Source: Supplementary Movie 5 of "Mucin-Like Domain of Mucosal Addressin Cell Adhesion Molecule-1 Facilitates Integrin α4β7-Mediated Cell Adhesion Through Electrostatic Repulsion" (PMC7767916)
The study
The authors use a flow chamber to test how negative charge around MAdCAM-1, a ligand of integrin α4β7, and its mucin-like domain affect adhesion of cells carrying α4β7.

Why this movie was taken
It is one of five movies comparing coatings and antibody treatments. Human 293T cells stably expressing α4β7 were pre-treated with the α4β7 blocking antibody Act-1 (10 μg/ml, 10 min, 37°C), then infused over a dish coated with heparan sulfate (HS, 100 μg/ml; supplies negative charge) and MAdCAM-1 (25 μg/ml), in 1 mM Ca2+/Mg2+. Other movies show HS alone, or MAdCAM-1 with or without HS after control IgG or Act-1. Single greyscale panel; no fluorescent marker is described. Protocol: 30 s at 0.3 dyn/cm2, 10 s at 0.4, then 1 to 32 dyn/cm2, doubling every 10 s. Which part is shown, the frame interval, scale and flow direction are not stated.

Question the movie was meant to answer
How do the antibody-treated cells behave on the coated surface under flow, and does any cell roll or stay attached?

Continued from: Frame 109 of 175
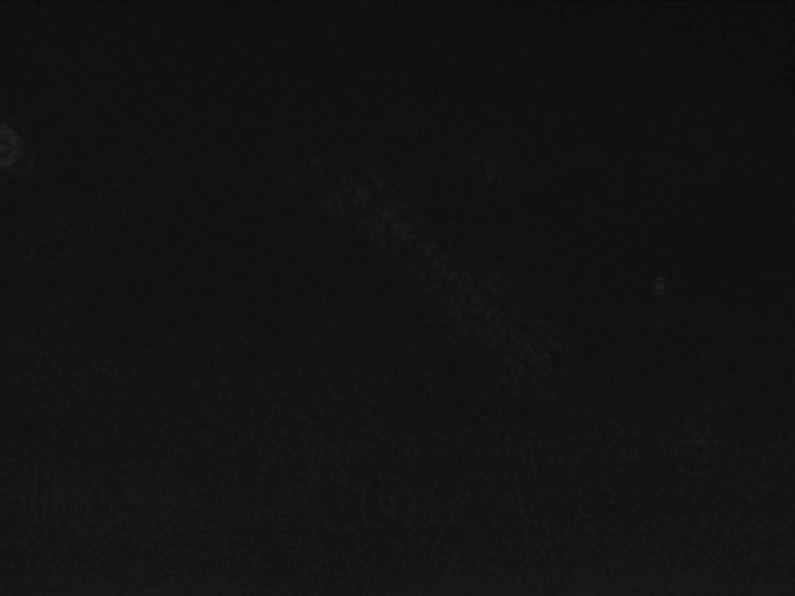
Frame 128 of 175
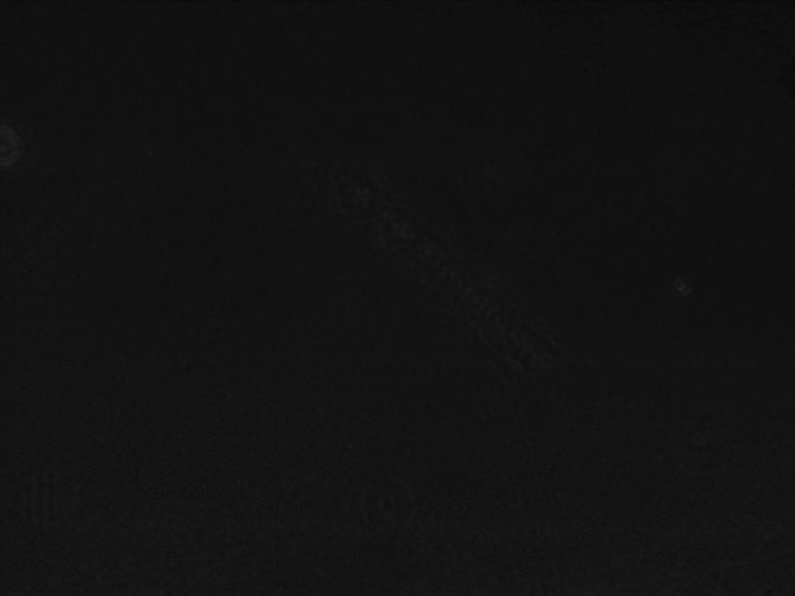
The faint, small object that crept to a halt early in the movie has now yielded to flow, so something loosely attached can still be shifted on the coating. It stays put for most of the interval, moves downstream by about its own width (nearly 3% of the field) between frames 122 and 124, then holds again. Its internal pattern looks tilted afterward, so it may have turned as it slipped. Having both arrived and slipped along the flow, it lies on the surface, and the cells that crossed it undisturbed probably passed above.

One short slip followed by renewed hold could be a cell losing and regaining contacts, including residual α4β7–MAdCAM-1 bonds, but a particle catching on the coating fits equally well.

The slip starts 40 frames after the jump attributed to 1 dyn/cm2. The two earlier jumps lay 20 frames apart, so the planned rise from 2 to 4 dyn/cm2 should fall just here and probably dislodged it, although no passing Act-1-treated cell leaves a streak to confirm the speed. New adhesion is hardly being tested. The large edge ring stays still, so the field itself did not shift.

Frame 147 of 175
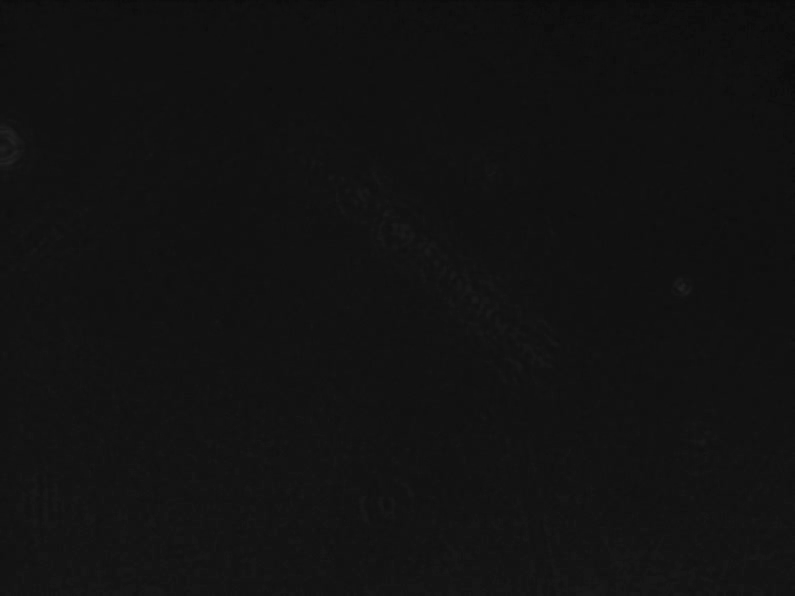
No Act-1-treated cell can be seen attached to or crossing the MAdCAM-1/heparan sulfate coating, and the system did not visibly change. The small object that slipped earlier now holds its new place, moving no detectable distance over these 19 frames. Its faint internal pattern varies only within frame-to-frame flicker, so there is no sign of creeping or rolling.

The two earlier speed jumps lay roughly 20 frames apart. If they were the steps to 0.4 and 1 dyn/cm2, the planned 10-second doublings should fall about that often, so stress has probably doubled again during or near this interval. The object would then be gripping well enough to resist stronger drag, as a snagged particle or a cell with several contacts could. Without passing cells to reveal flow speed, that remains a guess, and its hold cannot be assigned to α4β7. The emptiness itself shows no lasting adhesion, but it also means few new encounters are testing the block.

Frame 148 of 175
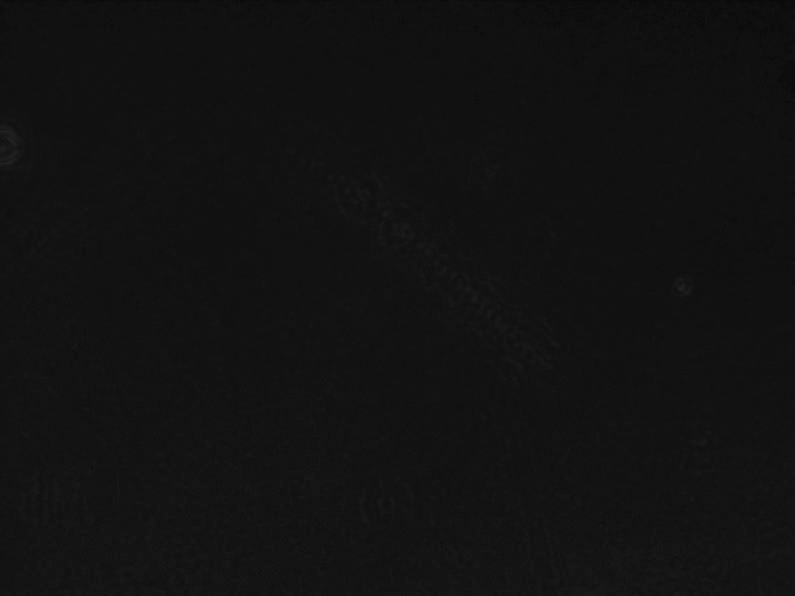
The system did not visibly change: no Act-1-treated cell is attached to the MAdCAM-1/heparan sulfate coating or passing over it. The small object that slipped earlier keeps its place and internal pattern, so whatever holds it, α4β7 or nonspecific contact, bears the present drag without measurable creep over this one interval. A faint oblique band of texture also stays in place in both frames, so it is not the streak of a fast cell; it is probably background. The remaining differences are no larger than flicker.

With no cell meeting the surface, this interval neither strengthens nor weakens the case for the α4β7 block. That case still rests on the earlier, crowded phase at lower flow speed, when many cells swept close to the coating and only one bright cell, at the field's edge, stopped, to be lost at the next rise in drag.

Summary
Α4β7 binds MAdCAM-1, allowing lymphocytes to roll or arrest under flow. These 293T cells carry α4β7, but Act-1 should block that bond, leaving drag against any residual or nonspecific contact with the MAdCAM-1/heparan sulfate coating. If the first steady phase (about frames 3–62) is the planned 30 s, frames are about 0.5 s apart.

At frame 1 the cells are rounded and barely moving; flow takes hold by frame 3. Through frame 62 they stream along one axis with graded speeds that fit different heights in shear flow. Speed rises by about a third between frames 62 and 63, then roughly 2.5-fold between 82 and 83, matching the steps to 0.4 and 1 dyn/cm2. One bright cell at the field's edge stands still from frame 71 to 82 and is gone at 83. Cell numbers then fall from dozens to under ten, and by frames 128–175 no passing cells are seen. Two small, faint objects also lodge: one creeps in by frame 20, slips at frames 122–124 and holds to the end; the other stays from frame 65 and creeps away at frames 94–99.

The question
Largely answered. Act-1-treated cells are carried over the coating, and almost none stays attached: one probable cell arrests for twelve frames, about 6 s, and is lost exactly when drag rises to about 1 dyn/cm2. No bright cell visibly rolls. In the companion control-IgG movie on the same coating, dozens of bright cells attach: about 15 by frame 20, 75–80 near frame 100, and over 40 still held at frame 175. That contrast supports an effective α4β7 block. The two small objects are several times fainter than resting cells and are probably debris or cell remnants; their hold cannot be assigned to α4β7. Tethers shorter than a frame could be missed, and after frame 90 too few cells pass to test adhesion at higher shear.

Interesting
First, the edge cell's arrest and its loss at a shear step suggest a weak hold, whereas many control cells survive higher steps. I am confident of the timing, less so that it is α4β7, because the cell is cut by the border. Raise the Act-1 dose and chelate divalent cations, which integrin binding requires, and see whether such rare arrests disappear.

Second, the faint objects creep, stop, slip and regrip. The downstream one slips where the planned rise to 4 dyn/cm2 should fall. The motion is clear; its cause and the objects' identity are not. A viability dye and a higher frame rate would separate a cell remaking contacts from debris catching.

Third, near-wall cells largely disappear as speed rises by frame 90, as they also do in the control movie, so this thinning does not itself show the block. Flow may limit encounters as well as break bonds. Let cells settle before starting flow, and count arrests per near-wall passage.

